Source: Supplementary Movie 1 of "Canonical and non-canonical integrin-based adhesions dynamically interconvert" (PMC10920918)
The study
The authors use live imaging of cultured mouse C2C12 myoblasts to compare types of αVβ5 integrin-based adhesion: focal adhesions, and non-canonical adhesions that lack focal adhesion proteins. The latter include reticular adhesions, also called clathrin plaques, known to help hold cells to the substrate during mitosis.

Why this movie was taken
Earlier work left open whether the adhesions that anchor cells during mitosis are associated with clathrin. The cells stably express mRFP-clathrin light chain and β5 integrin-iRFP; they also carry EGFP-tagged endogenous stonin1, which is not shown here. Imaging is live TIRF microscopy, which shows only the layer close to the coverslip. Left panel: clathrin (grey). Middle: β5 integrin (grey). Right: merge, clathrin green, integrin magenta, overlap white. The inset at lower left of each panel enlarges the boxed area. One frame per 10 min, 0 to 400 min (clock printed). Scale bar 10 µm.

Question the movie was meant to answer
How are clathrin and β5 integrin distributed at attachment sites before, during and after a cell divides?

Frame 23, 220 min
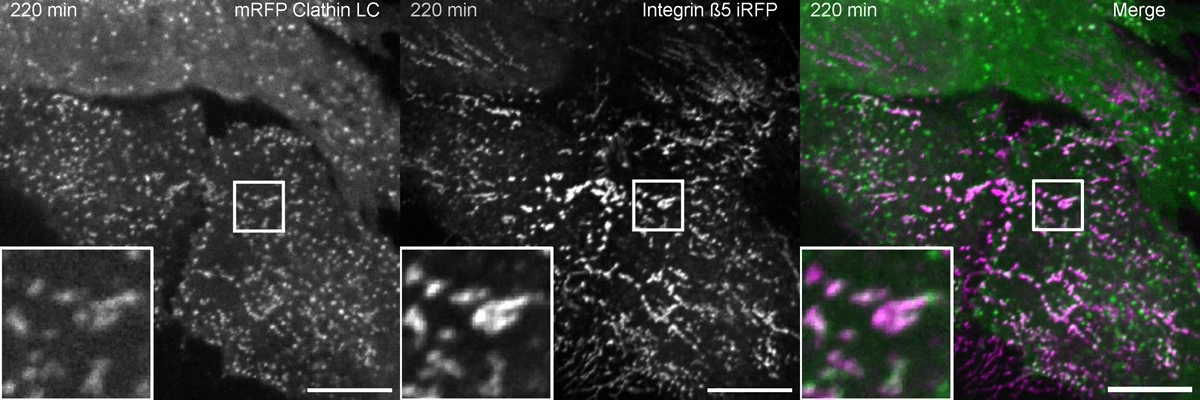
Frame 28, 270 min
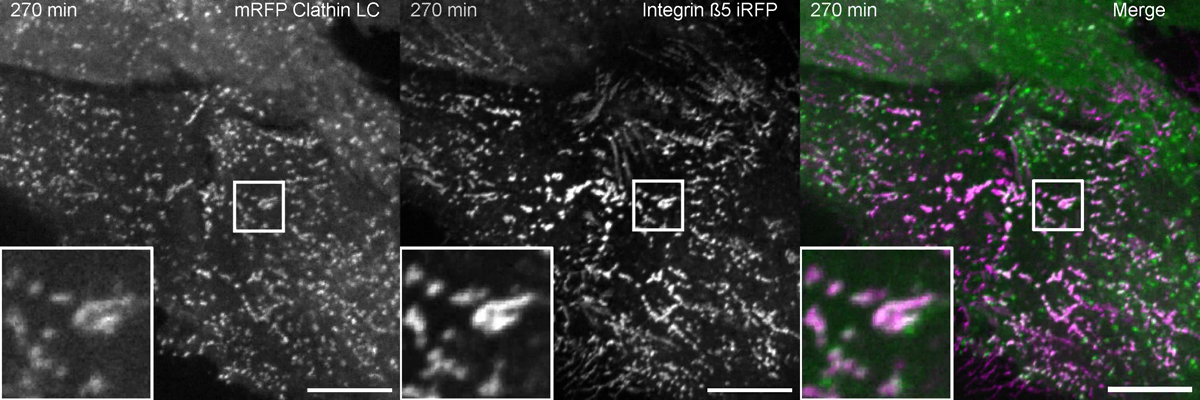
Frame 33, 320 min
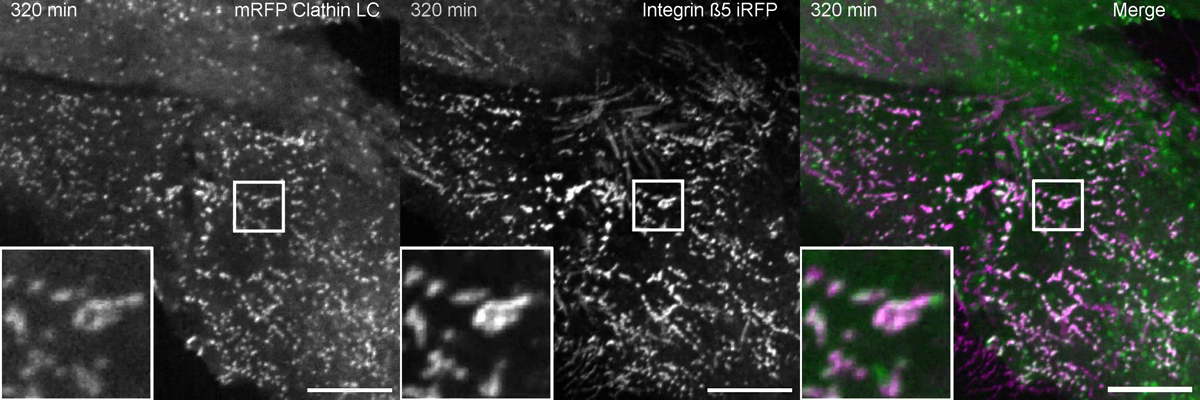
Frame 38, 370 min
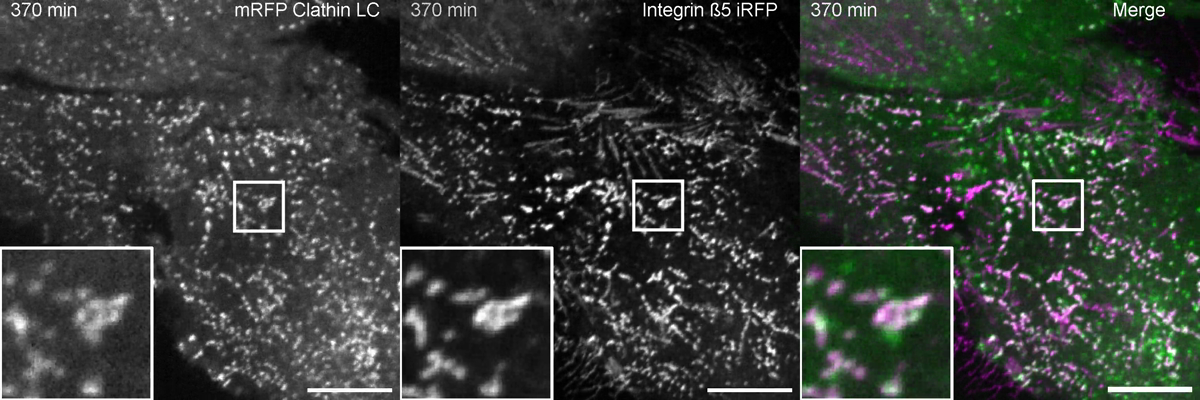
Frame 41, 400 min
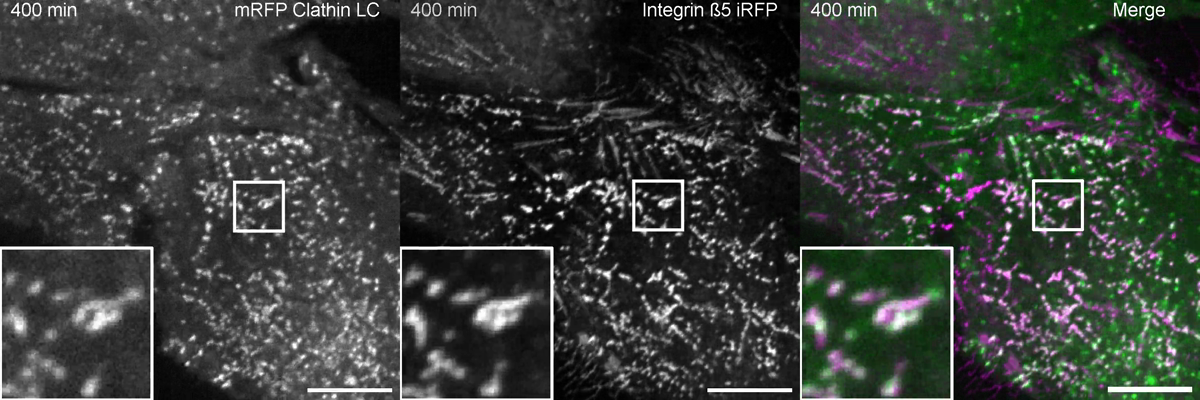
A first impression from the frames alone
A plaque loses its clathrin when the daughters' boundary crosses it and stays bare under the sister cell. Seen: the limb is coated at 330 min and nearly bare at 340 min, when only a slit is visible there. It remains bare to 400 min although the larger daughter covers it, while the adjoining arch stretch in that cell keeps its coat. The neighbour likewise lies over abandoned β5 streaks for hours with little clathrin on them. Inference: recoating may require β5 in the covering cell's own membrane, so a bare site would record which cell owns it. Alternatives are missing adaptors or a layer of sister membrane holding the covering cell off the glass.

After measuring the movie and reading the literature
Integrin patches stay mostly uncoated under the wrong cell
In one filmed cell division, an integrin patch used by one daughter cell lost its clathrin coat when the sister spread over it and stayed nearly bare for the remaining hour, and patches under a neighbouring cell also stayed mostly bare; why is untested.

The decisive tests, two-colour beta5, a membrane marker or EM, and a second division, cannot be run on these files. The cause is therefore untested, and all counts come from one division.

The reader's observation holds. beta5 patches stay fixed on the glass (drift 0.1 px or less). Clathrin on the arch limb was 69-113 grey levels above its surroundings at 220-330 min. It then fell to -2 to 18, with one value of 35 at 360 min, while beta5 dropped only from 220 to 188. The gap between the daughters passed at that time. The sister's lobe is close to the glass and makes clathrin spots nearby, and the adjoining arch in that cell stays coated.

Does it hold elsewhere? Of five boundary sites that changed hands, the limb body is the only secure nearly bare one. A second, adjL, is a probable reciprocal: coated under the larger daughter, bare at 220-260 min as the smaller one advanced, recoated by 270-280. But the gap ran very close to it, so it may have been partly uncovered, and its pattern correlation was not zero at 220 or 260 min. The other three lost most of their coat but kept partial or intermittent signal. A sixth lay over open glass and is excluded.

Under one neighbour, streaks stayed mostly bare for about 4.5 h: 1 to 5 of 15 foci positive per sampled frame, against 14 of 15 under the mother. A second group was recoated when a daughter took over. The neighbour's own ability to coat beta5 is not established. Its other region regained some correlation late, where neighbour and daughter cover were not separated.

The best reading is that a coat forms only on beta5 in membrane continuous with the covering cell, at about even odds. An interposed layer of sister membrane fits nearly as well. Delay is weaker but open: the limb was followed for 60 min, and one region took 80-90 min to recoat fully, daughter advance included.

The source paper reports clathrin loss on rounding and return under daughters, not dependence on which cell returns; Fig. 3 and Supplementary Fig. 7 were viewed and do not show it. PMC10431708 reports cancer cells coating fibroblast beta5 tracks, so foreign remnants can be coated in other cells. What remains new is the mostly uncoated state under a sister in this one division.

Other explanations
1) A layer of sister membrane or a thin lamella holds the covering cell off the patch. Fits the limb and cannot be separated by TIRF. Against: lobe in the TIRF field with puncta close by. About 20%.
2) Delay or edge effect: a just-covered site is not yet recoated. For: limb followed only 60 min, adjL 40 min; regional recoating at x245-320, y125-170 took about 80-90 min (17 at 190 min, 53 at 220, 82 at 280), though that includes the daughter's advance. Against: adjL and the second neighbour group recoat in 10-30 min; streaks stay mostly bare for hours. About 15%.
3) The covering cell lacks beta5, adaptors or enough clathrin. Open for the neighbour, whose own beta5 coats were not established; unlikely for the daughters, which coat patches nearby. About 10% for the neighbour's part of the result.
4) Site in the gap or out of focus. Unlikely for the limb; a real possibility for adjL. About 5% for the limb alone.
5) Bleaching, drift or display change: rejected, adjoining arch stable.

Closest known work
PMC10920918 (source, passages read): same loss and return of clathrin on stable beta5; does not ask which cell covers the patch. PMC10431708 (passages read): MDA-MB-231 and HCT116 cells accumulate AP-2 structures on beta5-anchored tracks left by fibroblasts, with Thy1/MFGE8 in trans. Same setting of a cell on another cell's remnants, opposite outcome, different cells; no self-versus-sister comparison in the passages read. PMC10225744 (keyword search): no neighbour, footprint or daughter passage in its text. Lock et al. 2018: seen only as a citation, not read. Left as new: the mostly uncoated state under a sister, and its contrast with the coated stretch in the same covering cell.

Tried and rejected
Measurements against the reading: limb transient at 360-370 min (35, 18; correlation 0.39-0.42, z 3.2-3.3); limb tip 31-36 at 370 and 390; focus y176 keeps 24-46, although its pattern correlation falls to -0.14 to 0.20 at 380-400; focus y215 10-25 when covered; adjL correlation 0.57 (z 3.1) at 220 and 0.49 (z 3.0) at 260 (0.14 at 240); 5/15 streak foci at 150 min and 3/15 at 330 and 360; streak correlation z 2.4-2.7 at 90 and 150-180; neighbour region x290-380, y85-160 regains correlation 0.2-0.35 (z 3-6) at 260-400, where neighbour and daughter cover were not separated; region x245-320 showed 20-26 at 120-140 min while partly covered, then 8-10 at 150-180.
Rejected: automatic 2D boundary trace failed; y165-178 trace after 330 min; streaks at x330-380, barely coated even at 0 min; beta5 intensity as ownership readout, since it fell at adjL while coated; focus y227, over the gap.

